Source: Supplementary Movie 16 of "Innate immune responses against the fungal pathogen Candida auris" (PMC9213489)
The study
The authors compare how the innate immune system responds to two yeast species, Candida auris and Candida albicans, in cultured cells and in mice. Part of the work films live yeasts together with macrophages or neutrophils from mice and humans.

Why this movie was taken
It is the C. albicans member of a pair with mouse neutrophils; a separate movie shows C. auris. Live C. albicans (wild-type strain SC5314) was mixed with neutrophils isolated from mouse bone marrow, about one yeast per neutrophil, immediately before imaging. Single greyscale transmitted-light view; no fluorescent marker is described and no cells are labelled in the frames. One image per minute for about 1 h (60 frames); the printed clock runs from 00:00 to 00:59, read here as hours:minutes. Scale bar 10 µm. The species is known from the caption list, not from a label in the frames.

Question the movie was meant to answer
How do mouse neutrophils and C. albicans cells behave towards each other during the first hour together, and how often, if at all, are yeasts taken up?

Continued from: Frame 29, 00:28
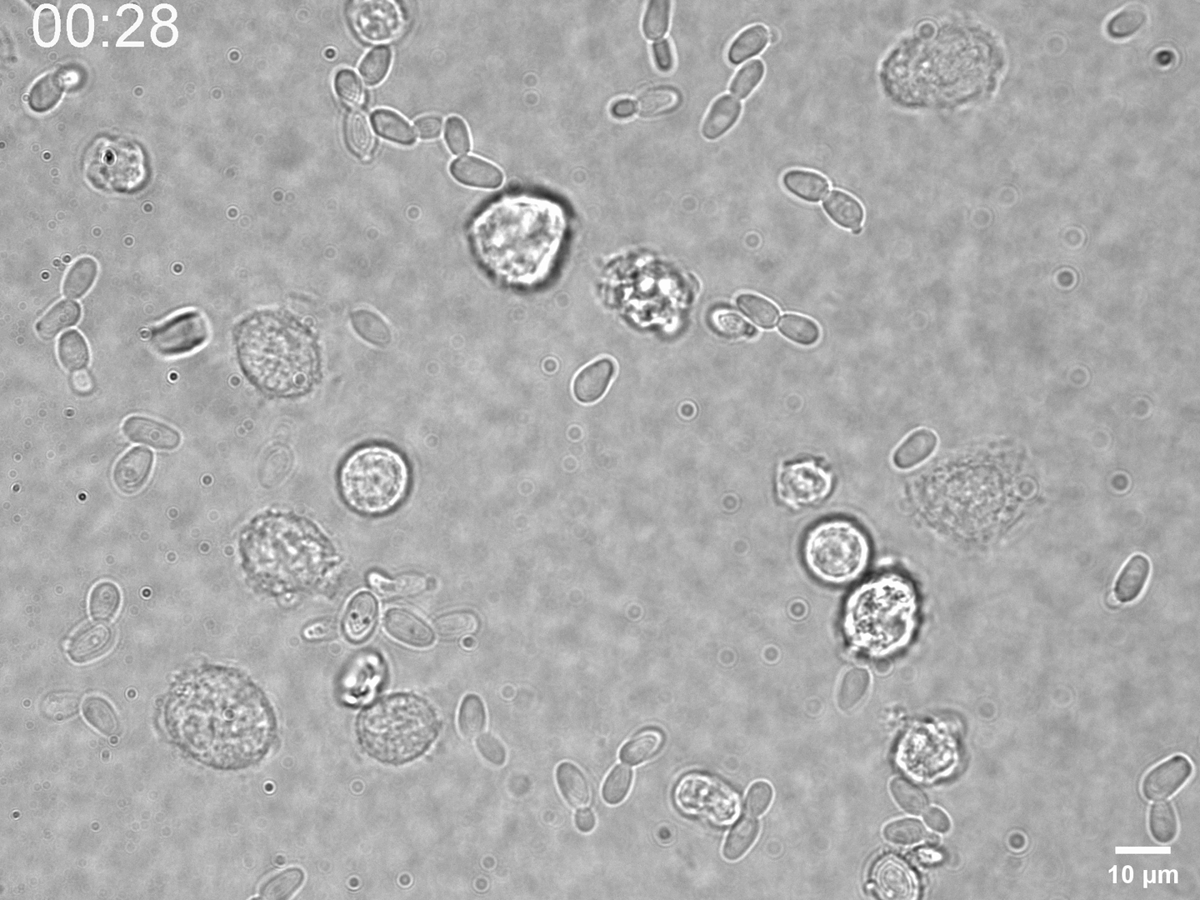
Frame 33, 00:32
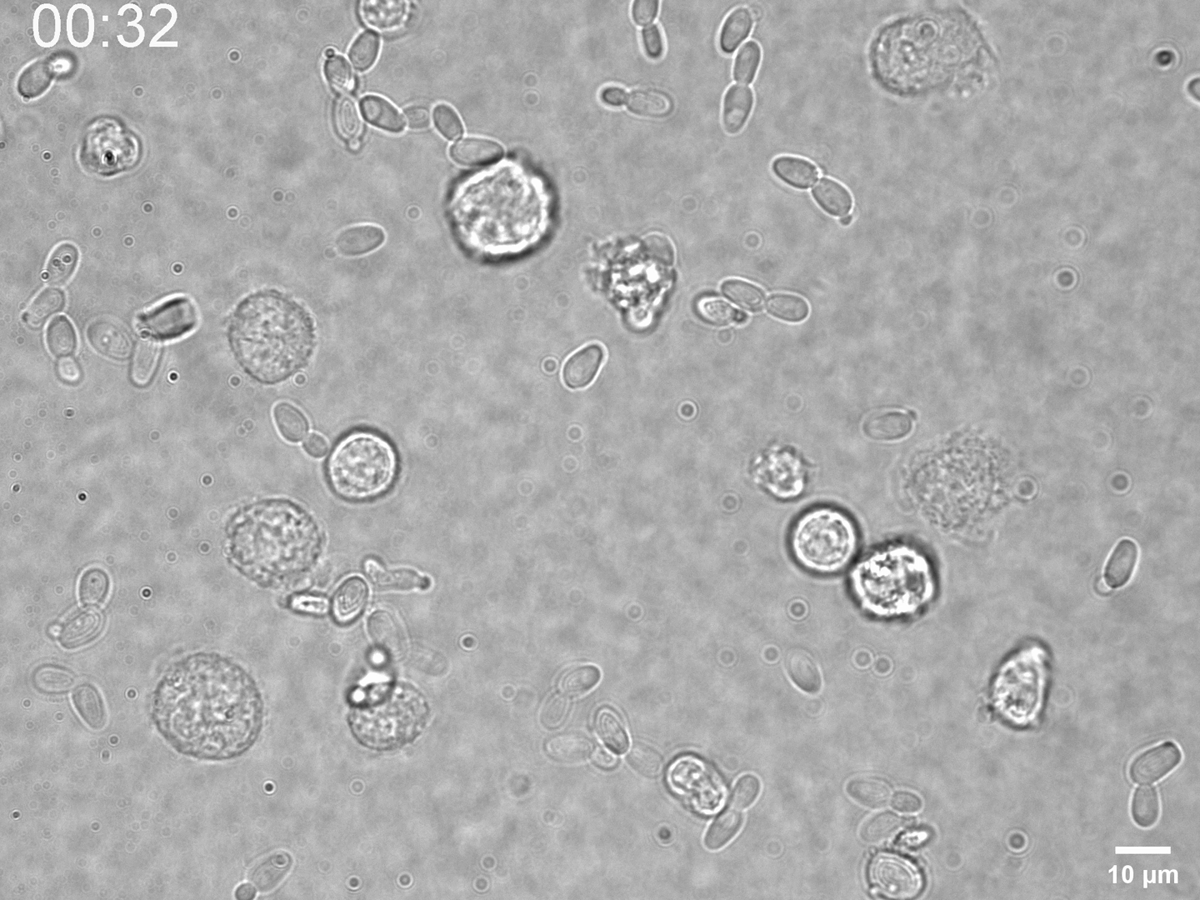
The lower-right leukocyte has now made its longest sustained run, but away from yeasts. It travelled about 20 µm from the lower cluster in four minutes, was lobed at 00:30 and trailed ragged material at 00:31, then tightened into a wedge. Repeated protrusion and rear contraction would explain this, and nothing suggests it carried off a yeast.

The knobbly central cell barely moved. It pushed out a small refractile bulge by 00:30 and a smooth, clear dome on another side by 00:31. Both persist, and the dome's lack of granules suggests a pressure-driven bleb where membrane separated from cortex; blebbing motility or early injury could each cause it.

The large central cell still lies against the end yeast of the chain that reached it at 00:24. It wandered by several micrometres a minute before that contact and by only about 1 µm a minute since, so the chain or new substrate adhesion may be holding it, without a cup. The disc-like body by the left cluster, still tumbling, now looks like bright beads against the flattened cell; a crenated erythrocyte seen edge-on would fit. I see no definite uptake or germ-tube growth.

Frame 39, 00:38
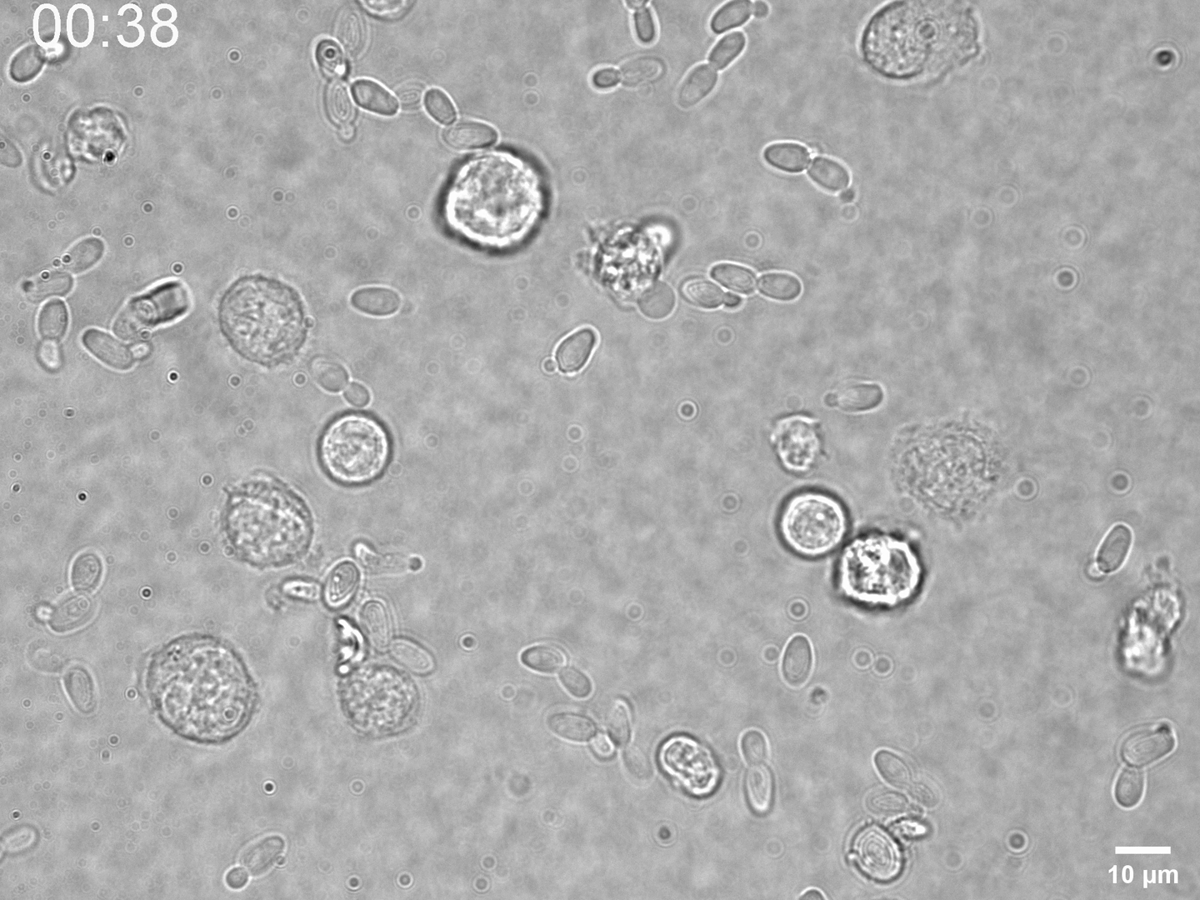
The central knobbly leukocyte is blebbing actively but going nowhere. Its refractile bulge broadened into a pale lobe, a bright bulge swelled on the opposite flank from about 00:36, and by 00:38 a smooth, granule-free dome about 7 µm wide faces the yeasts. Cortical contraction pushing membrane off weakened cortex would produce this; with almost no advance, early injury is now somewhat likelier than blebbing motility. The dome lacks a yeast's bright wall, so I would not read it as uptake.

The lower-right crawler is still travelling, about 25 µm in six minutes. It passed close beneath a budding yeast around 00:36, left it free, and stretched into a lobed, ragged form. A yeast pair that had lain against the small two-lobed leukocyte near the lower margin for almost half an hour swung away whole by 00:38, so even a long contact brought no cup.

The disc-like body by the left cluster is now a thin crescent, probably the same erythrocyte on edge. The lowest leukocyte shows nested curved outlines, already there as it drifted into view; they could be optical fringes, a nucleus, folds or an overlapping yeast. I see no definite uptake, and the yeasts remain ovoid or budding, without clear germ tubes.

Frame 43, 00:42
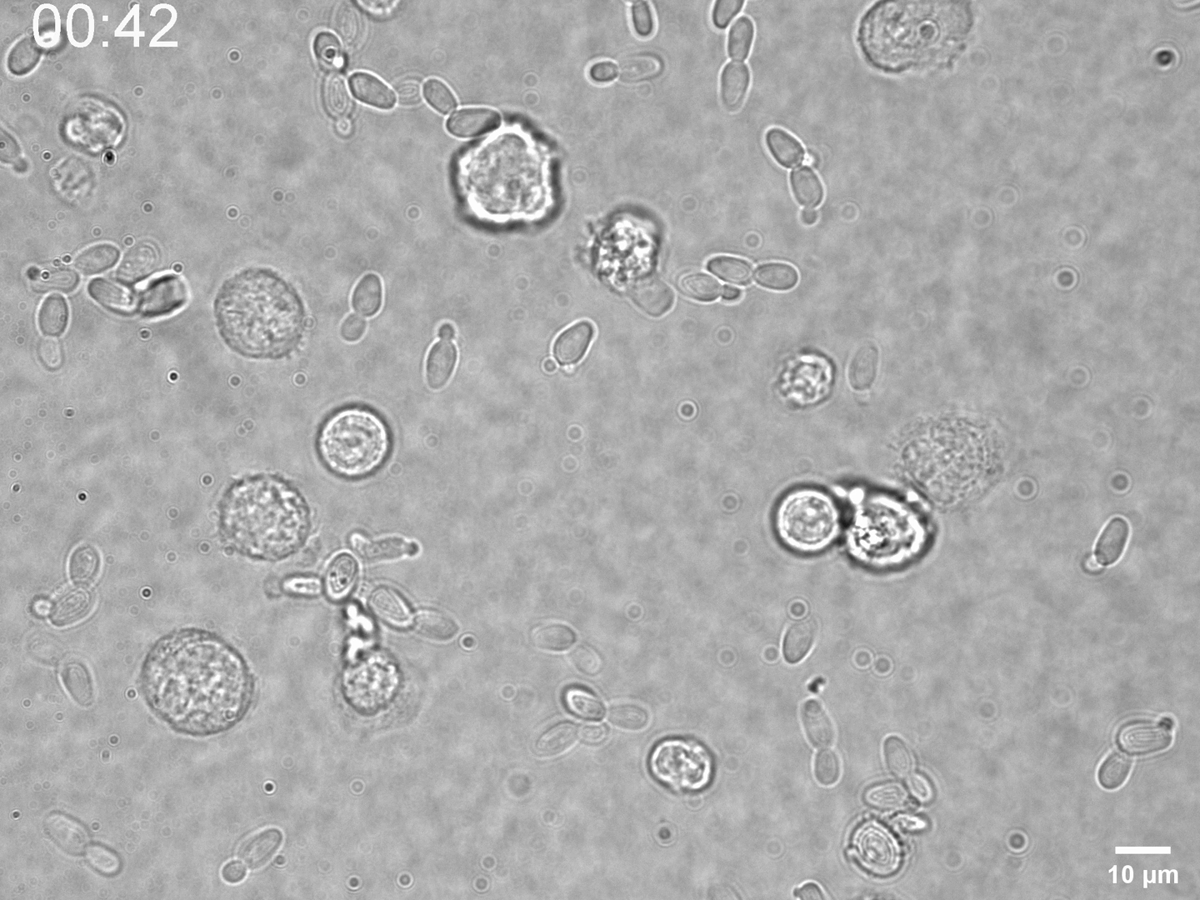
The leukocytes remain mobile, and their contacts with yeast still do not visibly progress to uptake. The small crawler moved about 12 µm away from the touching pair, mostly between 00:39 and 00:41. It met the end of a budding yeast at 00:40, but by 00:42 the yeast had swung away intact. The pair's darker member slid around its round partner toward the flattened cell, showing bright knobs at the junction. The lower-right crawler left the field carrying no recognisable yeast.

The blebbing central leukocyte lost its bright flank bulge by 00:40, while its granule-free dome persisted and elongated; local recovery of cortical actin could explain that retraction, though injury remains possible. The flattened cell below the left cluster contracted to a sharper, smaller body with a faint veil, repeating the retraction–respreading pattern seen in its neighbour.

The large central leukocyte still abuts a yeast chain, so this longer contact may be adhesive, but no cup is visible. The nested outlines in the lowest leukocyte persist; slightly defocused free yeasts show similar rings, so an internal or overlapping yeast remains possible. Germ tubes are still not clear.

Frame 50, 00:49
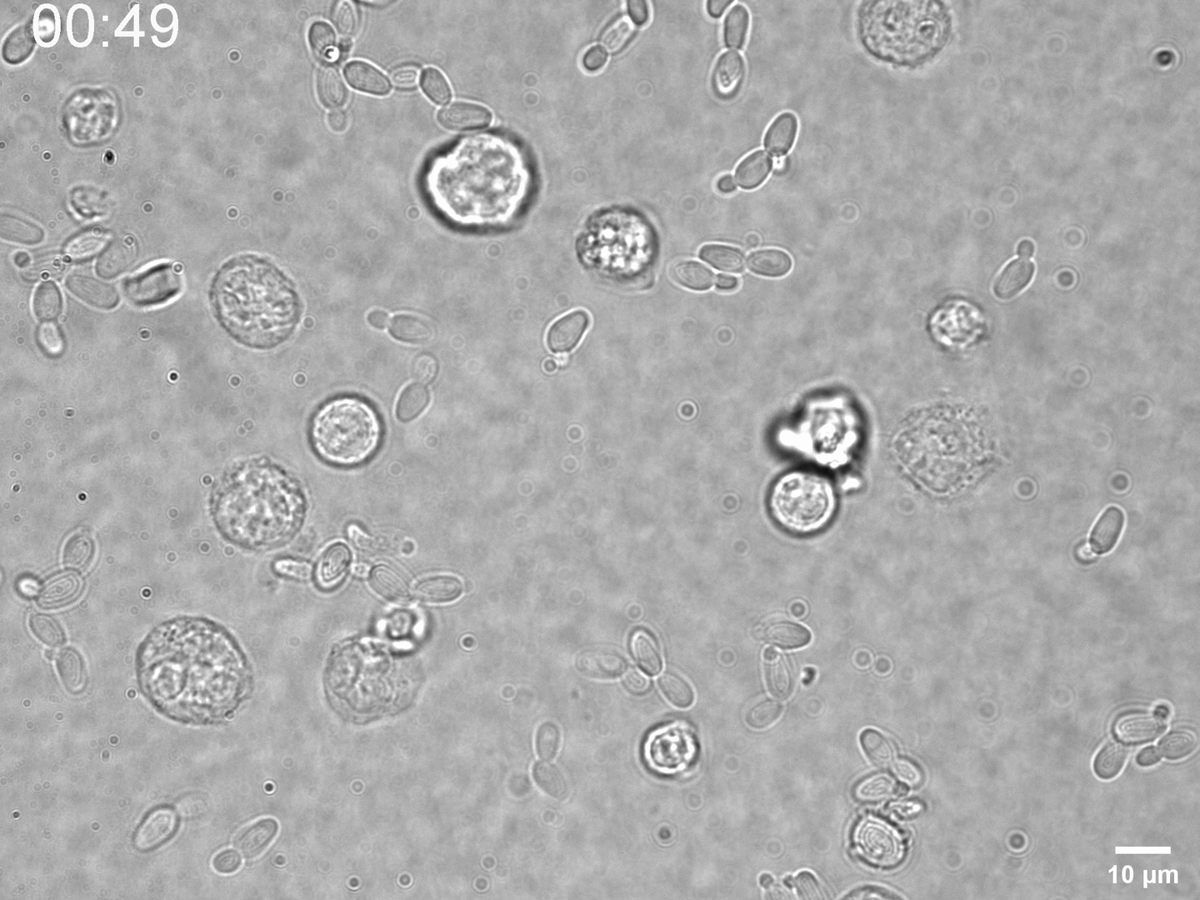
The most mobile small leukocyte and one yeast are travelling together, though nothing is engulfed. The small crawler advanced almost 30 µm, and the budding yeast it had met earlier covered a similar distance beside it while most other yeasts stayed near their places. Their centres remained about 10–13 µm apart, touching at 00:43–00:44 and then separated by a few micrometres. Followed from minute to minute, this seems to be the yeast that has stayed within about 22 µm of the cell since 00:00 and budded at about 00:31. A thin unseen tether, pushing or a local flow carrying both could explain this; the cell's round outline leaves passive transport open. No cup formed.

The blebbing central leukocyte withdrew its dome, mostly after 00:43, leaving a rounder cell. Cortical actin recovery and myosin contraction could do this, which makes irreversible injury less likely. The touching pair's darker member crawled about 20 µm around its partner, stretching and compacting without clearly detaching, again favouring reversible adhesion.

The flattened cell below the left cluster respread beside the disc-like body, now a bright ring with a central dip that fits an erythrocyte seen face-on. An oval inclusion is now clearer in the large lower-left leukocyte, but could be a nucleus, vacuole or overlapping yeast. I see no definite uptake or germ tubes.

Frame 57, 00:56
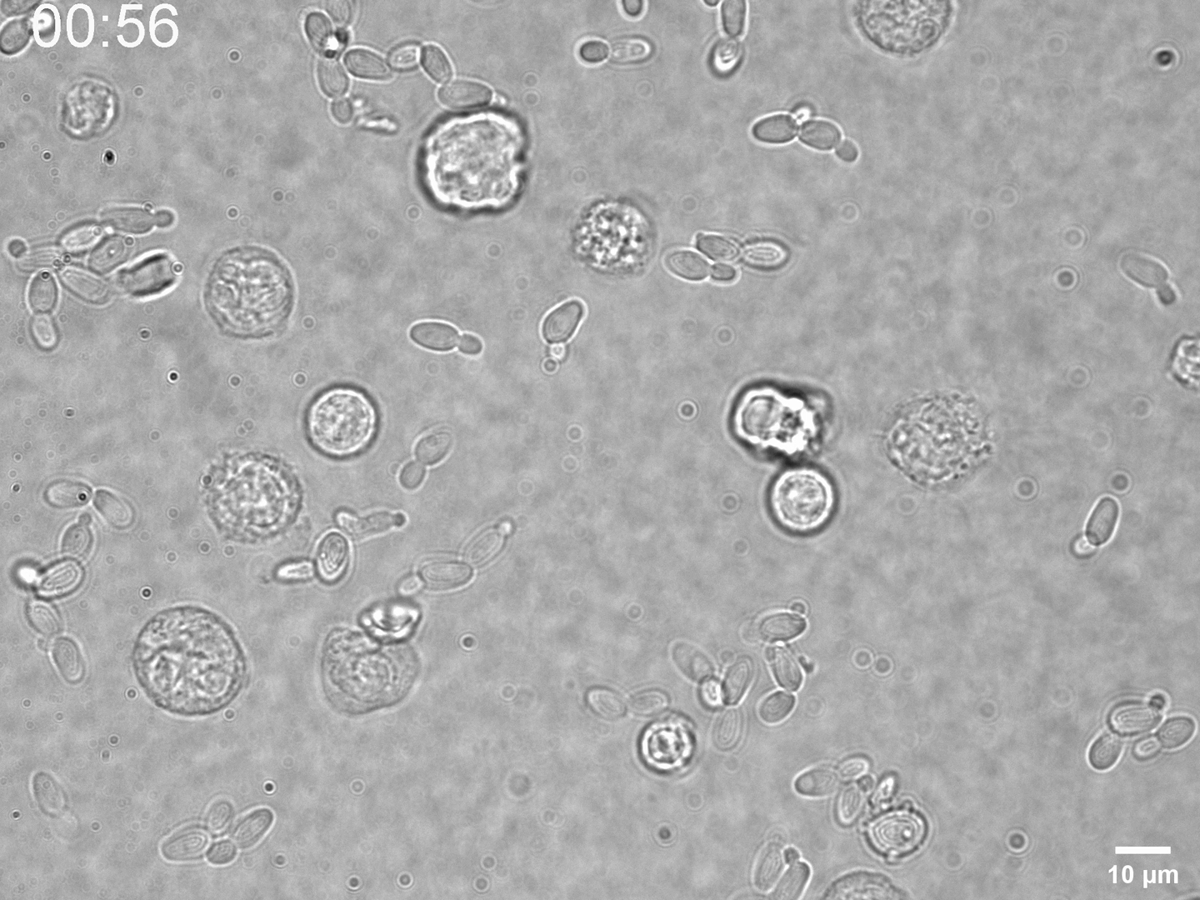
The small leukocyte again travels with its budding yeast without engulfing it. It advances about 40 µm to the field edge and the yeast follows for roughly 23 µm, staying close from 00:52 to 00:55 while most other yeasts merely pivot. This strengthens the case for a thin tether or local dragging, although the gap widens again by 00:56 and the yeast stays whole outside. The cell stays round throughout, with no clear front or tail, so a local current carrying both is also possible.

The touching pair's darker member retracts its knobs and by 00:52 pushes out a smooth, granule-free lobe, which persists as it reshapes while contact with its partner holds. No yeast is seen arriving, so a bleb or pseudopod fits better than ingestion. The formerly blebbing leukocyte has lost its dark, steep rim and shows discrete granules. Flattening could explain this, but so could injury, so my recovery reading at 00:49 is less secure.

The oval in the lower-left leukocyte is less distinct, slightly weakening the internal-yeast interpretation. Yeasts clump beside a small round leukocyte without a cup. I see no definite uptake or germ tubes.

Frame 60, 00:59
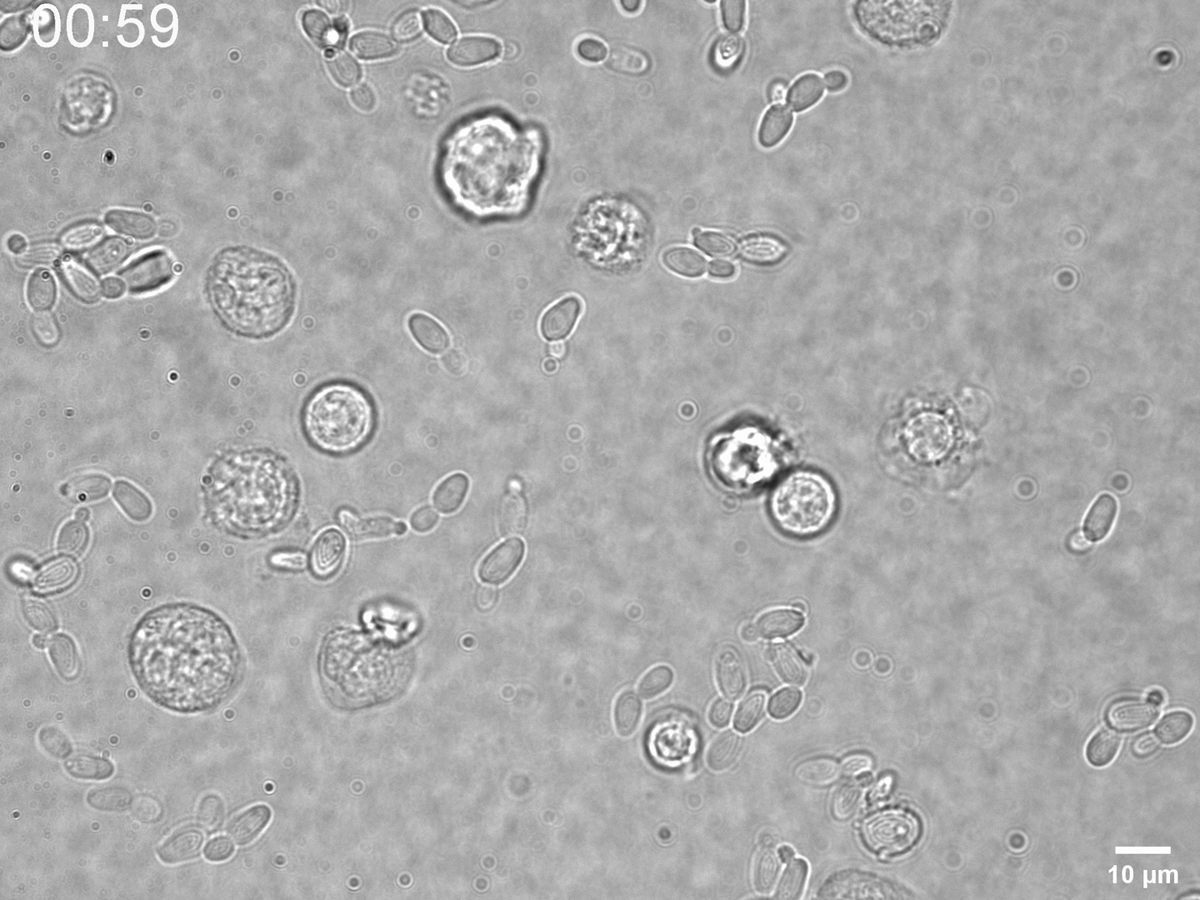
The flattened leukocyte to the right of the touching pair abruptly loses its organisation. Between 00:56 and 00:57 its broad, granular body becomes a rounded core about 9–10 µm across inside a ragged veil with pale bulges, which persists to 00:59. The core is probably the nucleus, exposed as the membrane fails and the cell dies, though violent retraction could look similar. No yeast touches it, and calling this NET release would need a DNA stain.

The touching pair's darker member slides around its partner, its smooth lobe largest at 00:57 and mostly withdrawn by 00:59, supporting a bleb or pseudopod over ingestion. The yeast chain parts from the large central cell after about half an hour of nearly continuous contact, so any hold was reversible. The small crawler has left the field, and its yeast follows over the same edge by 00:58, strengthening the tether or shared-transport idea.

The nested outlines in the lowest leukocyte stay ambiguous. The hour ends with no definite uptake and with yeasts that bud but make no germ tubes. That is unexpected for *C. albicans*, which germinates in serum at body temperature (PMC5515890), and fits *C. auris*, which forms no true hyphae (PMC6384714). In the companion film listed as *C. auris* with mouse neutrophils, germ tubes appear within about 20 min and leukocytes fill with yeasts, so the two labels may be exchanged.

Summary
Neutrophils normally find yeasts by receptor- and chemoattractant-guided crawling, bind them, and wrap actin-driven membrane around them. Here the cells achieved movement and contact, but no clear wrapping. At 00:00 most leukocytes were round; several spread thin margins by 00:02–00:07. One lower-right cell clearly crawled, probably through cycles of actin protrusion and myosin contraction, until it left the field around 00:41. Other round cells shifted by several micrometres a minute without polarising, probably jostled passively. Leukocytes touched yeasts repeatedly (00:03, 00:06, 00:17), then left them whole and free. Many meetings were passive, as drifting yeasts settled against cells. Leukocytes also met and parted, and the touching pair's darker member slid around its partner (00:42–00:59). One leukocyte blebbed (about 00:30–00:49), then flattened or was injured. A flattened neighbour abruptly lost its organisation at 00:56–00:57, probably dying. A disc-like body that sank in at 00:05 and tumbled beside the left cluster was probably an erythrocyte. Meanwhile the yeasts kept budding: the lone yeast below the blebbing cell showed a bud from about 00:40. Clusters enlarged through budding and probably drift, without germ tubes.

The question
The movie answers partly. Contact was frequent but usually brief, and I saw no definite uptake. Even contacts of about half an hour ended with the yeast whole outside: a pair against the two-lobed lower cell (about 00:08–00:36) and a chain against the large central cell (00:24–00:56, with a brief gap). The best exception is the small mobile leukocyte, whose yeast travelled with it but stayed outside (00:43–00:58). Uptake cannot be set at zero: the lowest leukocyte showed nested outlines from about 00:21, as it came into view, that could be an internal yeast, a nucleus, overlap or optical fringes. Unlabelled single-plane images, cells leaving the field and uncertain leukocyte identity prevent a reliable rate.

The species label also needs checking before this is read as neutrophils ignoring *C. albicans*. *C. albicans* makes germ tubes in serum at body temperature (PMC5515890), whereas *C. auris* forms no true hyphae (PMC6384714). In the films listed as *C. auris* with mouse neutrophils, human neutrophils and mouse macrophages, germ tubes grow; in those listed as *C. albicans*, including this one, the fungi only bud. The mouse-neutrophil film listed as *C. auris* also shows leukocytes crowded with yeasts. Exchanged labels are the simplest explanation, and they would make this the *C. auris* film. Poor engagement would then match human neutrophils in other work, 15% of which associated with *C. auris* at 1 h against 50% with *C. albicans* (PMC6106086). One field per species cannot measure that difference.

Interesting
1. One yeast stayed within about 9–22 µm of the small leukocyte from 00:00 and moved with it for tens of micrometres (00:43–00:58). A membrane tether could make capture separable from engulfment, but the cell stayed round, so a local current could carry both. Confidence is high for co-movement, low for a tether. Membrane dye with fast confocal imaging, receptor blockade and tracer beads would separate tethering from flow.

2. The flattened leukocyte collapsed to a round core within a minute (00:56–00:57), with no yeast touching it. This could be lytic death, NET release or violent retraction, perhaps triggered by soluble fungal products or by preparation and light stress. Confidence in abrupt disorganisation is high; in death, moderate. Impermeant DNA dye, annexin V and yeast-free controls would test it.

3. Yeasts budded for an hour beside leukocytes without a germ tube; the one bent, tube-like body kept its 13 µm length from 00:00 and was probably a dead cell. Exchanged species labels explain this most simply; medium or temperature could also hold *C. albicans* in yeast form. Confidence in budding is high; in the label exchange, moderate to high. The original file records, or species-specific sequencing of the cultures, would settle it.

